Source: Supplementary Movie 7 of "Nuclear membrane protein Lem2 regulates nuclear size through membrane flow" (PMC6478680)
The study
The authors ask what role inner nuclear membrane proteins play in setting nuclear size in the fission yeast Schizosaccharomyces pombe. They delete or add genes, disturb membrane synthesis or nucleocytoplasmic transport, and examine the nuclei. Lem2 is one of these inner nuclear membrane proteins.

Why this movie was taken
It shows cells lacking Lem2 (lem2∆) treated with 10 µg/ml cerulenin, an inhibitor of fatty acid synthetase that reduces the membrane available to the cell. Companion movies show treated wild type, untreated wild type and untreated lem2∆ cells. It is a single panel in grayscale: Cut11-GFP, a nuclear envelope marker, shown as a maximum intensity projection. Cells grow in a microfluidic chamber at 32 °C. Cerulenin was added 2 min before the first frame; the 31 frames run from 0 to 150 min, one every 5 min. Scale bar 10 µm.

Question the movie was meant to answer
What, if anything, happens to the nuclear envelope of cells without Lem2 over time in cerulenin, and when?

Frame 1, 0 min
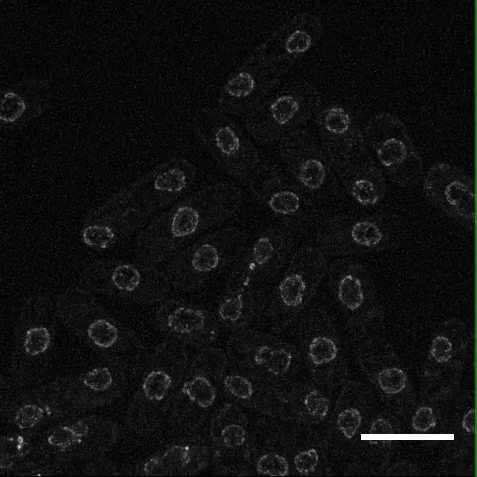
In fission yeast the nuclear envelope stays closed through mitosis, so the nucleus must gain membrane both to grow and to divide into two. Fatty acid synthetase supplies the acyl chains for those phospholipids, and the envelope is continuous with the ER, so membrane can flow between them. Cut11 is a transmembrane protein of nuclear pore complexes, which explains why it outlines each nucleus as a dotted rim with puncta across its surface. Lem2 normally sits in the inner nuclear membrane, where other work links it to envelope sealing (PMC11253665) and to limiting membrane flow between envelope and ER (PMC7264229). With Lem2 missing, cerulenin now tests whether the envelope can keep its area and shape when new lipid runs short.

Two minutes into treatment, little lipid depletion is likely, so this is close to a baseline. Most cells are in interphase, with one closed, round to oval nucleus about 2.5–3 µm across. One cell near the middle is in late anaphase: its two small daughter nuclei are still joined by a thin, beaded membrane bridge. Other cells hold two separated nuclei, probably just divided. Several nuclei are already long, lobed or patchy, and two cells at the lower left hold bright Cut11 clumps. Untreated lem2∆ cells in the companion movie begin with similarly irregular outlines, so this is probably the mutant and not the drug.

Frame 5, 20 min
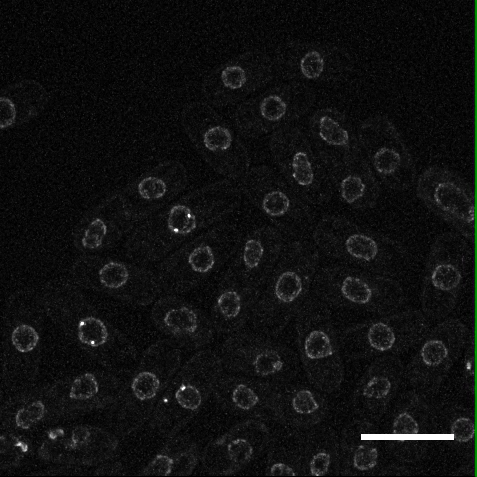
Two interphase cells have now entered mitosis, so cerulenin has not yet stopped cells from committing to division. In each, Cut11 gathers by 15 min into two intense, neighbouring spots on the rim, which lie on opposite sides of the nucleus by 20 min. These are almost certainly spindle pole bodies: Cut11 is known to anchor them in the envelope at mitotic entry, and a short spindle is probably pushing them apart. A third nucleus has one bright spot on its rim and another beyond it, perhaps a misplaced pole body.

The late-anaphase cell lost its membrane bridge by 5 min, and its daughters now have separate, closed envelopes. Most interphase nuclei keep roughly their size and a continuous rim; their corners and bulges come and go, so existing membrane probably still suffices. One nucleus below the middle, already lobed at the start, remains patchy and misshapen, but its early defect cannot be pinned on the drug.

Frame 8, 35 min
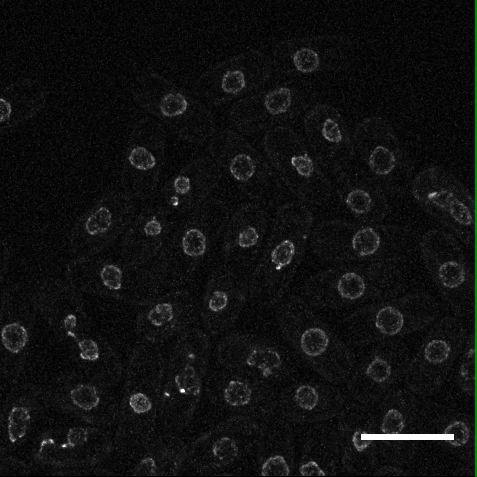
Both mitotic nuclei have now divided inside their closed envelopes, so the cells still find enough membrane to build two daughters, though not cleanly. In the upper one, Cut11 has left the pole bodies by 25 min as the nucleus stretches. By 30 min two daughters lie apart with Cut11 clumps between them, and at 35 min both are small, with one clump beside the upper daughter, perhaps leftover bridge membrane. The other divides into unequal daughters still joined by a short bridge. Splitting a nucleus at constant volume needs about a quarter more envelope, so scarce lipid may be limiting here.

The cell I suspected of a misplaced pole body holds bright Cut11 spots throughout without dividing, while its rim becomes patchy and distorted, probably a failing mitosis.

Some interphase nuclei now falter too. One at the lower left drops from about 7.6 to 5.2 µm² in outline between 30 and 35 min while keeping its total Cut11, so its pores crowd into a smaller, brighter rim. That is too fast for slow growth arrest; nuclear contents may have leaked, or envelope membrane may have drained into the connected ER, a flow Lem2 is reported to limit (PMC7264229). Others gain a lobe or rim cluster, and many remain round, so the response is uneven.

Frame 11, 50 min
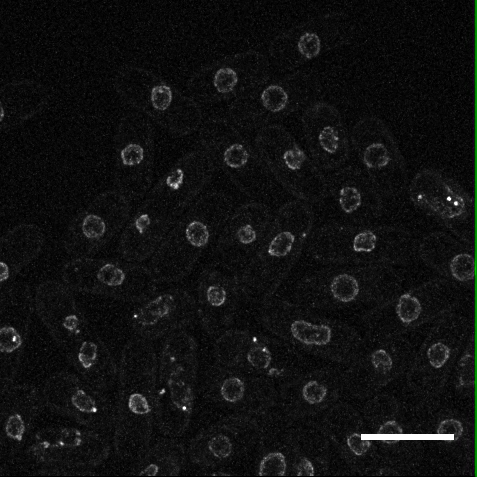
Nuclei are now diverging: some still divide with an intact envelope, while others cannot hold one together. One round interphase nucleus enters mitosis normally: Cut11 marks closely paired pole bodies at 40 min and opposite ones at 45 min, then leaves them by 50 min as the nucleus lengthens inside a smooth, continuous rim. A nucleus at the left edge shows new Cut11 spots by 45 min, so commitment to mitosis continues.

Farther left of the dividing nucleus, a nucleus that was already long and uneven at 0 min stretches again from 40 min and its rim becomes faint and patchy, with bright Cut11 at its ends and then one spot beyond it. The right-edge cell likewise swaps its distorted outline for scattered Cut11 and intense spots, and the lobed nucleus below the middle gains bright spots on and outside its rim. These are probably failing mitoses, with pole bodies detaching from a weakened envelope, though a rupture cannot be seen directly.

The earlier unequal daughters have lost their bridge but stay mismatched. In the other pair, the upper daughter's clump moves back against it, supporting leftover envelope. Among interphase nuclei, one to the right of centre visibly shrinks and becomes angular, from about 7.7 µm² at 35 min to 5.7 µm².

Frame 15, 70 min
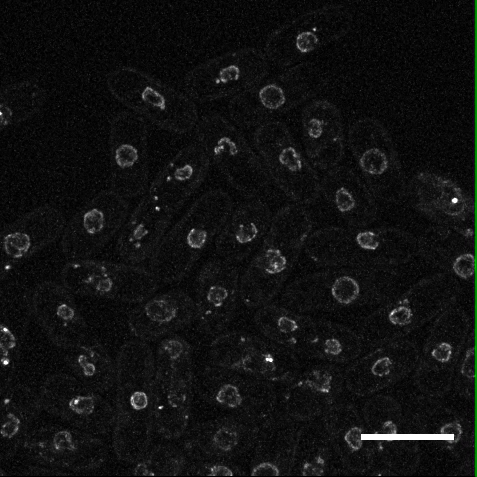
Envelope failure is now spreading into interphase nuclei, so mitosis is not needed to expose the defect. The typical Cut11 outline has fallen from about 5.7 µm² at 20 min to 3.8 µm². The round nucleus above centre shrinks from about 7.1 to 4.4 µm² between 45 and 60 min without losing Cut11, then becomes an open, C-shaped arc by 70 min; others notch or break into patches, with Cut11 puncta lying off the rim. Scarce lipid may leave ruptures that cells without Lem2 seal poorly, or let envelope membrane drain unchecked into the ER; Cut11 cannot separate these. A few nuclei stay large and round, so cells still differ in membrane reserve or cell-cycle stage.

The lengthened nucleus does divide: a beaded bridge joins two daughters at 55 min, has broken into puncta by 60 min, and leaves two small nuclei. Other mitoses fail: in the right-edge cell, bright Cut11 spots draw together until they cannot be told apart at 70 min, suggesting spindle collapse. The stretched nucleus loses its spot and rounds into one faint outline, probably leaving mitosis undivided. The larger of the earlier unequal daughters constricts and begins to come apart.

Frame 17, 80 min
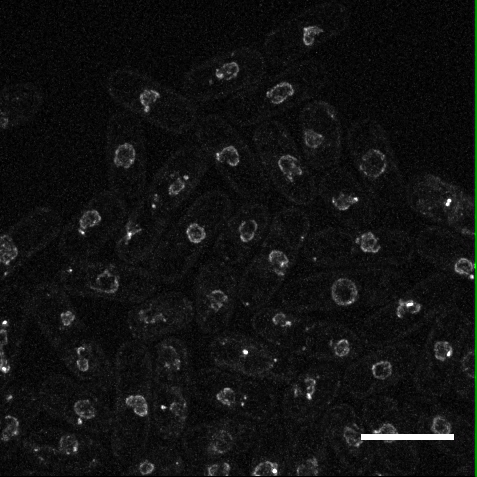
Nuclear envelopes are collapsing quickly in more interphase cells, yet some collapses partly reverse. The topmost nucleus goes from a round rim of about 5.8 µm² to a bent arc within 10 min, and one right of centre becomes triangular, then a flattened patch tipped by a bright Cut11 spot. Halted growth alone cannot explain such speed. A tear that releases nuclear contents could, and so could envelope membrane drawn off into the ER; the topmost nucleus keeps its Cut11 as it shrinks, so pores are crowded and not lost.

The C-shaped nucleus, however, rounds up into a nearly closed rim, and a compact, bright one at lower left enlarges and becomes lobed. Ruptures may therefore be resealed and nuclei refilled by import even without Lem2, though Cut11 cannot test this. One left-hand nucleus forms a closed ring by 75 min but is irregular again at 80 min, so recovery is fragile. The larger of the unequal daughters has split by 75 min into two small, separate bodies, so envelope can also pinch off in fragments.

A distorted nucleus on the right gains paired bright spots, probably pole bodies entering mitosis. The right-edge cell's single spot resolves into a pair about 0.5 µm apart, so its spindle remains short or collapsed. Two large nuclei stay round.

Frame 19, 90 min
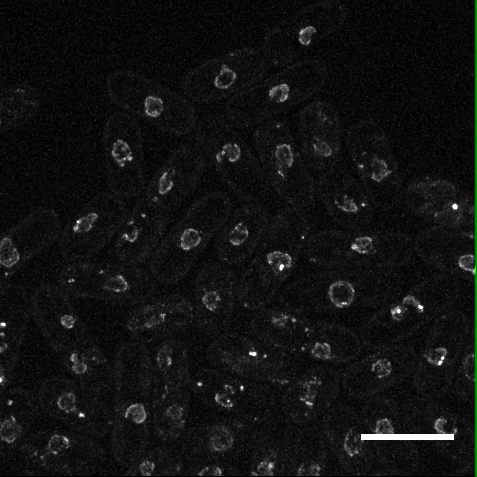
Envelope collapse and recovery are now running side by side, so individual nuclei change state back and forth while the population stays shrunken. The upper-left nucleus, crumpled at 80 min, is a closed round rim by 90 min, and its neighbour near the top also rounds up. The former C-shaped nucleus closes by 85 min and keeps a side clump. Yet it regains only about 5.4 µm² of the 7.1 µm² it had at 45 min, and the typical outline is about 3.5 µm². Reclosure therefore seems possible without Lem2, but restoring the lost area does not; leakage and refilling by import cannot be seen with Cut11.

One of the two large round nuclei fails: its rim roughens at 85 min and is a shrunken patch with stray puncta by 90 min, so staying large did not protect it. The other stays round but gains a bright rim spot, probably pole bodies at mitotic entry; similar spots mark a nucleus near the centre and the one below the upper-left nucleus.

In the distorted mitotic nucleus on the right, the pole bodies separate to about 2.5 µm while the envelope bends into an uneven arch between them, so the spindle probably still pushes without a smooth envelope. The right-edge cell's pair reads as a single spot again.

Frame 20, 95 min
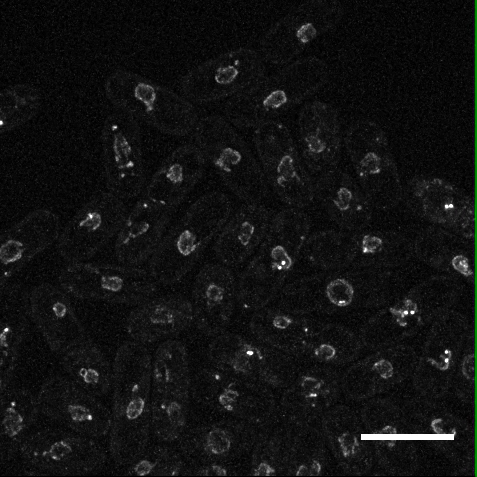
Spindles are now pulling away from, or giving way inside, weak envelopes. In the cell below the upper-left nucleus, the rim spots of 90 min have become bright poles about 4.3 µm apart, with the envelope stretched between them but not reaching the upper pole: a spindle that has elongated within 5 min and probably left its envelope behind. In the distorted mitotic nucleus on the right the opposite happens. Its pole bodies drop from about 2.5 µm apart to 0.7 µm, and the envelope arch between them crumples into a clump. A soft envelope may no longer anchor or brace the poles, although tilt of the spindle could shorten its apparent length.

Commitment to mitosis continues. The large round nucleus now resolves two closely paired pole bodies on a smooth rim, and the nucleus near the centre also shows a pair. Below and to the right, another pair sits at the end of an envelope that has opened into a thin curved strip.

Several interphase envelopes recover: the topmost C-shape closes, and a flattened patch right of centre becomes an oval. At lower left, the small body that split from its nucleus by 75 min lies against it as a ring, so the fragment persists. The upper-left round nucleus grows a tail, so recovery remains temporary.

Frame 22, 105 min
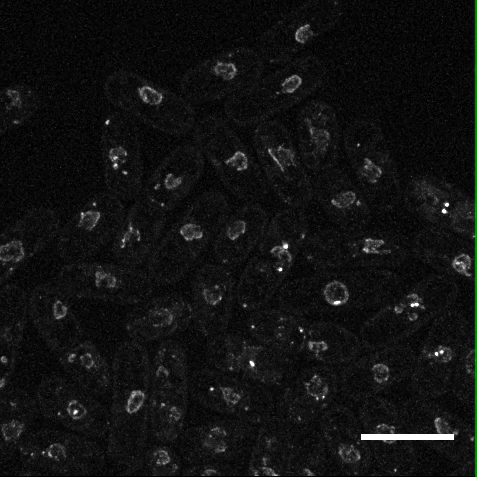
Envelopes without Lem2 can open and close again within about 5 min. Just left of the centre, two neighbouring interphase nuclei show gaps at 100 min, one a C with a flap and the other an open cup, and both have nearly continuous outlines by 105 min. That favours rapid reclosure, although a deep fold or uneven Cut11 could mimic a hole in projection. The upper-left nucleus also pulls in its tail and stays closed, while the topmost one reopens into a C.

Others worsen: an upper nucleus becomes a straight Cut11 strip about 3 µm long beside a faint patch, probably flattened membrane, and a small one below the centre scatters into puncta.

In the central mitotic nucleus, the pole bodies separate from about 0.7 to 2.5 µm despite a broken arch between them, so its spindle still pushes. In the cell below the upper-left nucleus the outermost spots reach about 5 µm apart, with the envelope reduced to a patch and further Cut11 spots between them. The distorted nucleus on the right keeps its poles close, supporting spindle failure over tilt. The round nucleus keeps a smooth rim, but its pole spots have lasted about 20 min without separating, slower than the division at 40–45 min, perhaps a mitotic delay.

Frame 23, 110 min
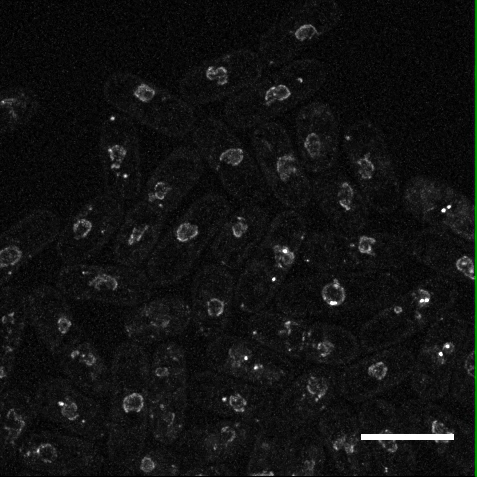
Spindles are still pushing in several cells, but the envelope no longer travels with the poles. In the central mitotic nucleus, pole-body separation grows from about 2.5 to 3.3 µm, while the Cut11-marked envelope gathers around the upper pole and leaves the lower one out in the cytoplasm. That pole has probably pulled free of weakened membrane. In the cell below the upper-left nucleus the poles are more than 6 µm apart, with the shrunken envelope lying between them and touching neither. Below and to the left of the central cell, a single bright spot resolves into two about 1.5 µm apart with only patchy envelope around them. The distorted nucleus on the right keeps its poles close and leaves an envelope fragment behind. The round nucleus has held paired poles for 15 min and a pole spot for about 25; in other work Cut11 stayed on the poles 12.5 min in control cells and 16.5 min under another fatty acid synthase inhibitor (PMC4813296), so this one is delayed.

Interphase envelopes still cycle. The upper nucleus loses its straight strip and regains a more compact outline, so that flattening was not terminal, and its faint neighbour condenses into an oval. The tailed nucleus left of centre becomes smooth, while two near the top notch or open, and an arched one at left flattens. Repair continues but does not last.

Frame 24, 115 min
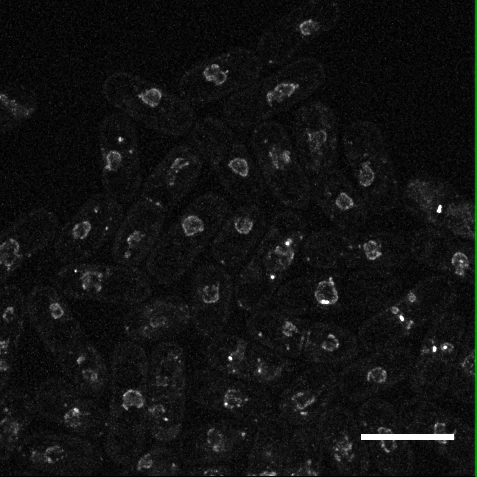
Long spindles are now parting from their envelopes or collapsing. In the central nucleus the poles separate from about 3.3 to 4 µm; the lower one is alone in the cytoplasm, and the upper one sits at the edge of the broken Cut11-marked membrane. The spindle probably still elongates but can no longer pull the envelope with it. In the cell below the upper-left nucleus, the spots that were more than 6 µm apart are under 2 µm apart, beside a small re-rounded envelope, so its spindle has probably collapsed, though stray Cut11 spots make the poles hard to follow there. On the right, the closely paired poles move about 3 µm from their previous position as the envelope breaks into small rings and patches around them, probably a collapsed spindle adrift without an intact nucleus. The round nucleus still holds paired poles after 20 min, and its rim turns angular, so the delay persists while the envelope begins to yield.

Interphase envelopes keep cycling. Right of the centre, an open, armed nucleus becomes a nearly closed two-lobed outline and an elongated one becomes compact. Meanwhile, a round nucleus at lower left opens at its base, and one left of the round mitotic nucleus becomes a U. Reclosure still works, but not stably.

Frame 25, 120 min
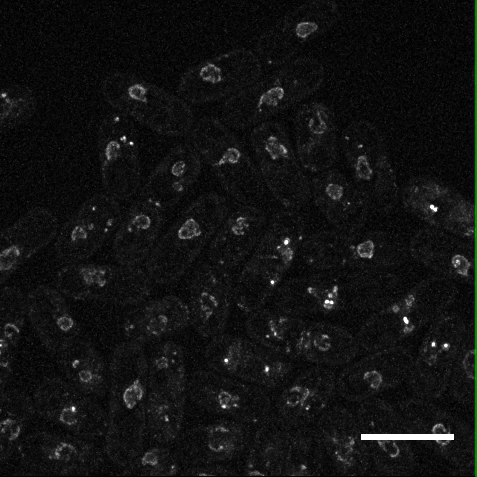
The nucleus held longest at mitotic entry now loses its envelope. After about 25 min with paired pole bodies, its angular rim collapses within 5 min into a small clump around the pair, with Cut11 fragments to the side. The poles remain about 0.5 µm apart, so a long spindle was not needed to break it; membrane weakened by scarce lipid and missing Lem2 probably gave way during the delay.

In the central mitotic nucleus the poles separate further, from about 4 to 4.6 µm, while the envelope shrinks to a patch beside the upper pole; the lower one remains isolated.

Interphase envelopes keep cycling. The nucleus open at its base at lower left closes into a pointed oval, and an open arc above left of centre becomes a small closed oval with a separate fragment, so reclosure may leave membrane behind. Near the centre, meanwhile, a round nucleus crumples and a closed one regrows a tail.

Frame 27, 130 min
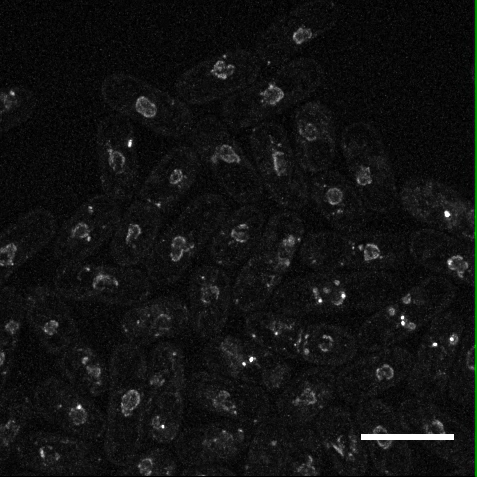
Long spindles are now resolving in opposite ways, neither inside an intact envelope. In the central nucleus the poles reach about 5 µm at 125 min, then Cut11 leaves both by 130 min, as it did in the earlier successful division, so this cell is probably exiting mitosis. Most of its envelope sits as patches on the upper side, with only puncta near the lower pole. Below and to its left, poles about 5 µm apart spring back to roughly 1 µm within 5 min, most likely spindle collapse.

The long-delayed nucleus separates its poles, from about 0.5 to 2.6 µm over 10 min, after its envelope has broken into small rings, so its spindle can still push.

Interphase reclosure persists. The upper-left nucleus loses its tail and becomes a smooth oval, but its outline grows only from about 4.6 to 5 µm², so any refilling is slight. Below it, the envelope of the mitotic cell splits into two strips and recloses, leaving its bright pole bodies outside. Others deform again, including the upper nucleus, which flattens into a strip once more.

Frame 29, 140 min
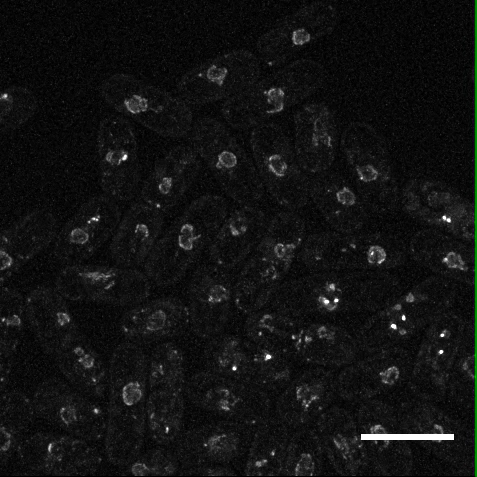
After mitotic exit without an intact envelope, the central cell now gathers its membrane into two unequal bodies. Its upper Cut11 patches, stretched into a strip at 135 min, become a small ring with a flap, and the lower puncta form a fainter cluster. It may be starting to reseal envelope around separated chromatin, though chromosomes are unlabelled.

Spindles elsewhere are unstable rather than simply working or dead. The long-delayed nucleus draws its poles back from about 2.6 to 1 µm or less, amid small membrane rings. Below and left of the central cell, poles that had collapsed move apart again, from about 1 to 3.9 µm. In other work, blocking fatty acid synthase makes spindles bend and buckle inside a closed envelope that resists them (PMC4813296); here little envelope surrounds the poles, so lost anchorage may matter more, and tilt could contribute.

Interphase envelopes still cycle: the upper strip rounds into a closed oval and its left neighbour closes, while the faint nucleus on the strip's other side crumples.

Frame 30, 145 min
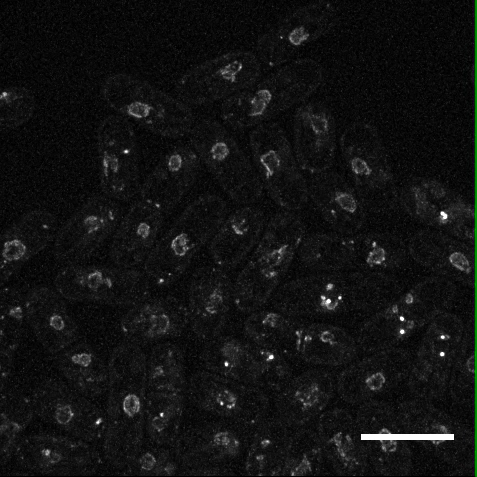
Poles are still slipping in and out of contact with weakened envelopes. In the mitotic cell below the upper-left nucleus, the bright Cut11 pair lay outside the envelope at 130 min and against it at 135–140 min; it now lies about 2 µm away again, as the envelope collapses within 5 min into two parallel strips. The pole bodies are probably only loosely held, if at all.

The re-lengthening spindle below and left of the central cell continues, with poles moving from about 3.9 to 4.9 µm apart, so its earlier shortening was reversible. The closely paired poles elsewhere on the right barely change their spacing.

In the central cell, the small ring opens into a stretched patch and the two membrane bodies lie closer together, so neither has resealed stably.

Interphase reclosure persists: an arch left of centre becomes a small closed oval, the topmost-right C becomes an elongated outline, and an irregular patch at the right becomes a smooth oval. Meanwhile a round nucleus at left turns patchy and an oval one near the upper right grows a tail, so closure remains unstable even after nearly two and a half hours.

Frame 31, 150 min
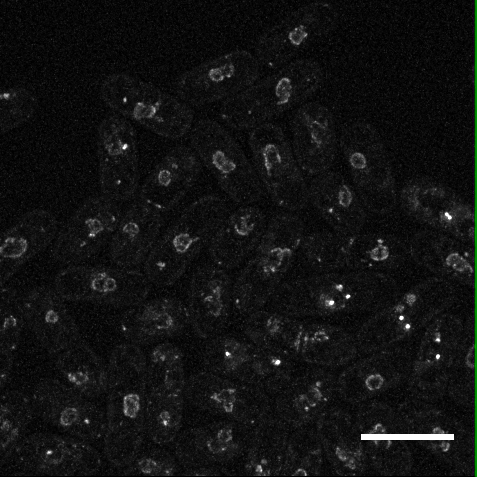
After 150 min in cerulenin, nuclei without Lem2 have neither settled into a stable shape nor been lost altogether; their envelopes still open, fold and close within 5 min, but at a reduced size. The typical outline is about 3.3 µm², against 5.3–5.7 µm² in the first 20 min, and few are round. Near the top, one round nucleus bends into two lobes and an irregular neighbour becomes two touching rings. To the right of them, a tailed nucleus becomes a small smooth ring, and one left of centre closes its gap but grows a short tail.

In the mitotic cell below the upper-left nucleus, the two strips give way to a faint, patchy envelope beside the bright pole bodies, so their separation was again reversible or partly a matter of folding. The spindle below and left of the central cell lengthens from about 4.9 to 5.5 µm with little envelope around it. The central cell's membrane remains an open arch with puncta, without clear daughters.

Scarce lipid probably keeps undoing repair. In the companion movies, treated wild-type interphase nuclei stay round and full-sized for the same 150 min, and untreated lem2∆ nuclei are irregular but do not shrink like this, so the collapse needs both the drug and the loss of Lem2.

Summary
Fission yeast divide their nuclei inside a closed envelope, so they need membrane from lipid synthesis and the connected ER. At 0 min, Cut11 outlined mostly round or oval interphase nuclei, some already lobed or patchy, and one cell was finishing division. Mitoses still produced two daughters up to about 60 min, sometimes unequal or with Cut11 clumps left behind, while other mitotic envelopes became patchy from about 35–50 min. Interphase nuclei shrank too: the typical outline fell from about 5.7 µm² at 20 min to 4.8 at 50, 3.8 at 70 and about 3.2 by 100 min, then stayed there. From 60–80 min many also notched, opened into arcs or crumpled, so mitosis was not required.

Shape did not decline steadily. From 80 to 150 min, many outlines opened and closed again, often within 5 min, without regaining their size. Cells still entered mitosis, but poles separated from broken or collapsed envelopes; one cell's spindle left its envelope between 90 and 110 min, and a round nucleus smooth at 105 min had collapsed around its poles by 120 min. Tracked nuclei kept their Cut11 while shrinking, so pores were crowded and not lost.

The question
In cerulenin, the envelopes of these lem2∆ cells shrink and become unstable: nuclei distort and seem to open, and some re-form closed, smaller outlines. The first clear interphase shrinkage appears at about 30–35 min, failure spreads at 60–80 min, and instability lasts to 150 min. Compare 0 with 70 min for onset, and 105, 120 and 150 min for continuing failure and recovery.

The movie answers what happens to the Cut11 outline, and when, clearly. It answers rupture only partly, since folds or uneven Cut11 can look like gaps in a projection, and shrinkage could instead come from envelope membrane draining into the ER, a flow Lem2 is reported to limit (PMC7264229). The companion movies supply the comparison this one lacks. Treated wild-type interphase nuclei stay round and about 4.5–5.5 µm², though some divisions give very small daughters. Untreated lem2∆ nuclei are often irregular or patchy but keep their size. Interphase collapse therefore needs both lipid shortage and loss of Lem2, whereas irregular shape does not need the drug.

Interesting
First, collapsed interphase outlines often close again but stay small. This could be repeated rupture and repair without Lem2, or membrane shifting back and forth between envelope and ER. I am confident of the shape reversals and the net shrinkage, less of repair. A nuclear import reporter with fast z-stacks would test leakage; an ER marker would test membrane flow; removing ESCRT-III components would test the repair route.

Second, bright Cut11 pole spots persist for about an hour in the long-delayed nucleus and longer in the right-edge cell, whereas an early division lost them within about 10 min. In other work a different fatty acid synthase inhibitor lengthened this stage only from 12.5 to 16.5 min (PMC4813296). This suggests mitotic arrest, perhaps through the spindle checkpoint; I am moderately sure. Tubulin and securin markers, with and without Mad2, would test it.

Third, poles separate to 5–6 µm with little envelope between them, and one pair shortens and then lengthens again. Spindles may elongate without an intact envelope but collapse or buckle; I am fairly sure of the separation, less of buckling, since tilt could contribute. An untreated lem2∆ cell also keeps bright poles outside its nucleus for more than 90 min, so losing Lem2 alone can sometimes free poles. Three-dimensional imaging of tubulin, a pole protein and chromatin would test this.

